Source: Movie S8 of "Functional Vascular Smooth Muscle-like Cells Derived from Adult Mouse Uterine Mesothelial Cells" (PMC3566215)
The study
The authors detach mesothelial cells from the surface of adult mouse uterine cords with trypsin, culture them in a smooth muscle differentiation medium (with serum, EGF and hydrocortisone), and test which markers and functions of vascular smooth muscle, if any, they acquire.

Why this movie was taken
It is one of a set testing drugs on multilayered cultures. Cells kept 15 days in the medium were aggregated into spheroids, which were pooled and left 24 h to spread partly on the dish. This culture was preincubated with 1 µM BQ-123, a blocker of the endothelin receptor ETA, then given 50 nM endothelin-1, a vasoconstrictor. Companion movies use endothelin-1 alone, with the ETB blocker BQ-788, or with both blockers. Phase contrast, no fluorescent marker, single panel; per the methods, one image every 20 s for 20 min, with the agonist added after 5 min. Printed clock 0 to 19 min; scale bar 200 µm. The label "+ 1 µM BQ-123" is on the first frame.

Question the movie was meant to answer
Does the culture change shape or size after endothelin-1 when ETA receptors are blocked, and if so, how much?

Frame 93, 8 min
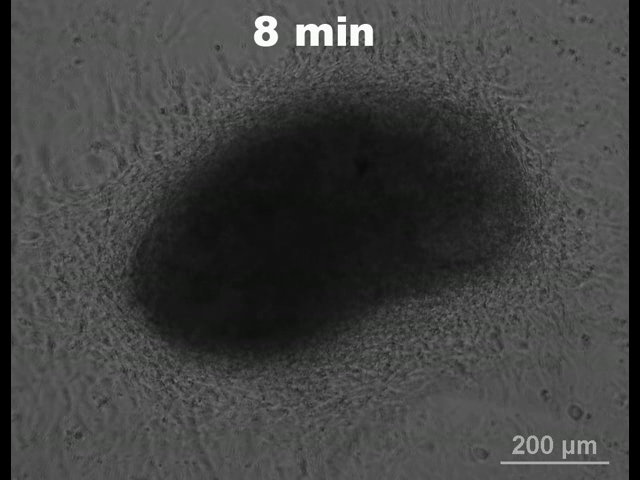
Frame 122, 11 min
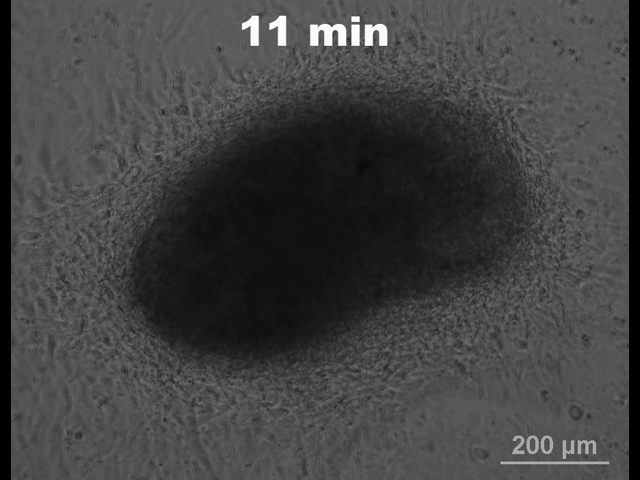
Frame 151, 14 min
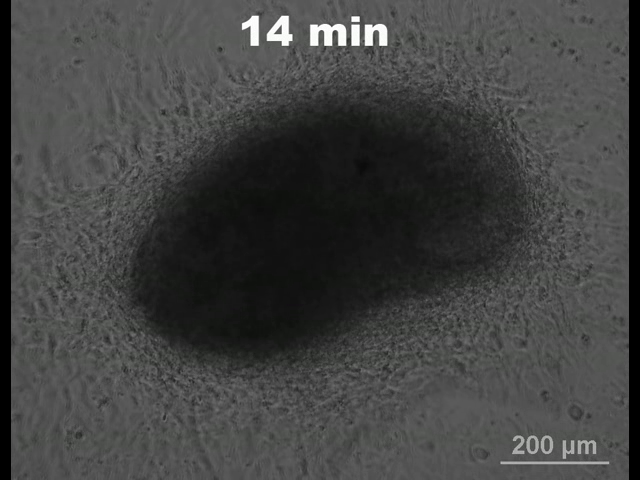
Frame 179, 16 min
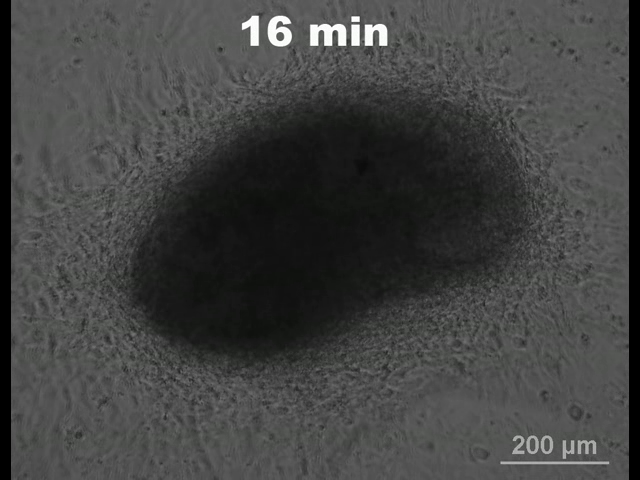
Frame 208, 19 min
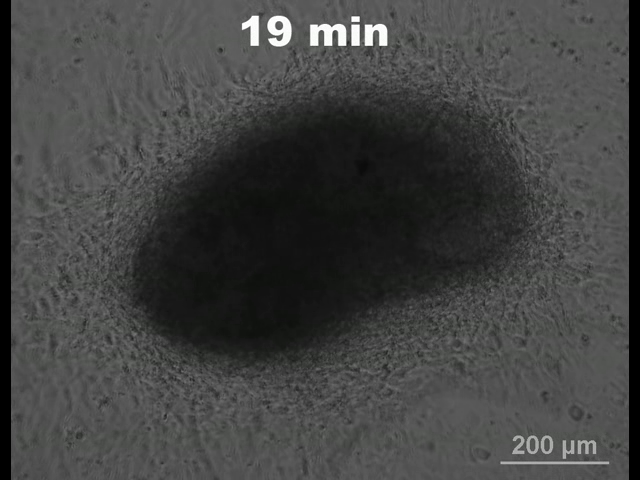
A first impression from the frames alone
A slow contraction escapes ETA blockade: the culture tightens by a little over 1% although its outline looks fixed. By eye the core hardly changes, so the movie could be scored as complete inhibition. The displacement measurements in the notes show otherwise: a flat baseline to 5 min, then convergence of surrounding cells by under 1 µm at 11 min, about 2 µm at 14 min and about 4 µm at 19 min, with roughly 10 µm of core shortening. Movement from opposite sides cannot be simple stage drift. Known pharmacology allows a residue through ETB, or through ETA because BQ-123 is competitive. Which receptor carries it here is inference.

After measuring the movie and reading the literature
Blocking one endothelin receptor leaves a slow contraction
In the one published movie with the main endothelin receptor (ETA) blocked, the cell mound still pulls its surroundings inward by about 5 µm after endothelin-1, starting late and still growing when the movie ends, an effect the authors had already scored as "very weak".

What cannot be tested comes first. No movie with BQ-123 plus vehicle exists, no culture got KCl in the same well, and there is one movie per condition. Endothelin-1 as the cause in this culture, and the receptor, are therefore inference.

What is seen: under ETA blockade the mound looks still, but it contracts (1 of 1 movie). Tracking several hundred patches gives a near-flat baseline, no net strain until about 7 min, then convergence to the last frame. All 8 sectors and 4 of 4 quadrants shorten. The collar ends about 5 µm further in, tissue over 120 px out about 1.2 µm, and the deep core hardly moves. Drift gives one direction and a magnification change would grow outward. Sharpness is level and synthetic shrinkages are recovered. The signal survives without core points (-0.90%). The first reader's timing holds, but the 10 µm is collar-to-collar, and the thresholded core area does not shrink.

Of five companion movies, three converge by 1.2-1.6% (endothelin-1 alone, with the ETB blocker, and KCl). Two do not: both blockers, and angiotensin II. The BQ-123 culture ends at 0.82%, half to two thirds of the other endothelin cultures. Between 6 and 9 min it shortens at 15-18% of their rate; after 15 min its rate lies between theirs, with overlapping intervals. Its rate rises until about 12 min and is then steady. Whole-field onset is 1 to 1.4 min later, but onsets by quadrant scatter from 5.2 to 14.2 min, so the delay is less secure than the contraction. Late mixing or a weaker culture could give both.

Which receptor carries the residue cannot be told. Silence with both blockers favours ETB, but that field is flatter, has no positive control, and BQ-788 weakly blocks ETA. Breakthrough at ETA is as plausible. In rat arteries 1 µM BQ-123 prevents responses up to 8 nM endothelin-1, against 50 nM here. In human uterine artery the same dose barely shifts the response, and both blockers do more.

The source paper already reports this movie as 'very weak contraction', '-/+' (n=2) in Fig 7B2, and invokes ETB. It describes no measurement of the movies. What remains new is a time course and a size for one culture, plus a mismatch with angiotensin II, which shares the '-/+' score but shows no net strain in its 1 movie. The pharmacology is ordinary. Longer recordings with BQ-123 plus vehicle, several BQ-123 doses, and KCl at the end would settle it.

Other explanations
1. Stage drift or a jolt at addition: excluded; translation removed, 8 of 8 sectors inward, jolt precedes the response. <2%.
2. Focus or magnification change: motion peaks 25-80 px outside the core and falls beyond; sharpness flat. <3%.
3. Spontaneous tightening, cooling or medium change: 0 of 2 non-contracting movies (S6, S5) show net convergence, but their cultures have other shapes and BQ-123+vehicle was not shown. About 10%.
4. Late mixing or diffusion in this well causing the late onset: not excluded. S1, also a large mound, began about 1 min earlier. About 25% as a contributor to the delay.
5. A weaker or stiffer culture rather than receptor blockade causing the smaller response: not excluded, no KCl in the same well. About 25% as a contributor.

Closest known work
Nearest is the source itself, PMC3566215 (opened): same movie, residual contraction reported as very weak; no time course. Nearest outside it is PMC3027698 (opened): human uterine artery, BQ-123 and BQ-788 at 1 µM; BQ-123 shifts ET-1 EC50 from 24.5 to 33.9 nM without changing the maximum, both blockers inhibit more. Same drugs, doses and partial escape; different tissue, no delay under BQ-123 in the passages read.
PMC2879375 (opened): rat mesenteric arteries; 1 µM BQ123 prevents responses up to 8 nM ET-1; ET-1 binding to ETA quasi-irreversible, BQ123 reversible; an ETB agonist gave no contraction.
PMC3471877 (opened): BQ-123 Kb 9.4 nM (CHO-ETA), 0.6 nM (human PASMC); second messengers, not contraction movies.
PMC5723704 (opened): ETB on muscle can clear ET-1.
PMC8330899 (not opened, listing): slow ET-1 contraction of stellate cells measured by beads.
Left as new: only the measured time course and size in one culture.

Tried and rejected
Thresholded core area: insensitive, scatter about 1.6%. Direct tracking to one reference loses the most deformed points in strong movies (S1 325 to 179 above NCC 0.6); replaced by chained tracking. p90 displacement and strongest-disc strain pick up non-convergent motion: S5 reads about 1.8 µm and up to -0.57% with no net strain. Quadrant strains are too noisy for onset: S7 and S4 also scatter, and one S4 quadrant expands by 1.8%. Core texture as the source of the signal: rejected, as dropping core points gives -0.90%. A first run crashed on windows at the image edge.

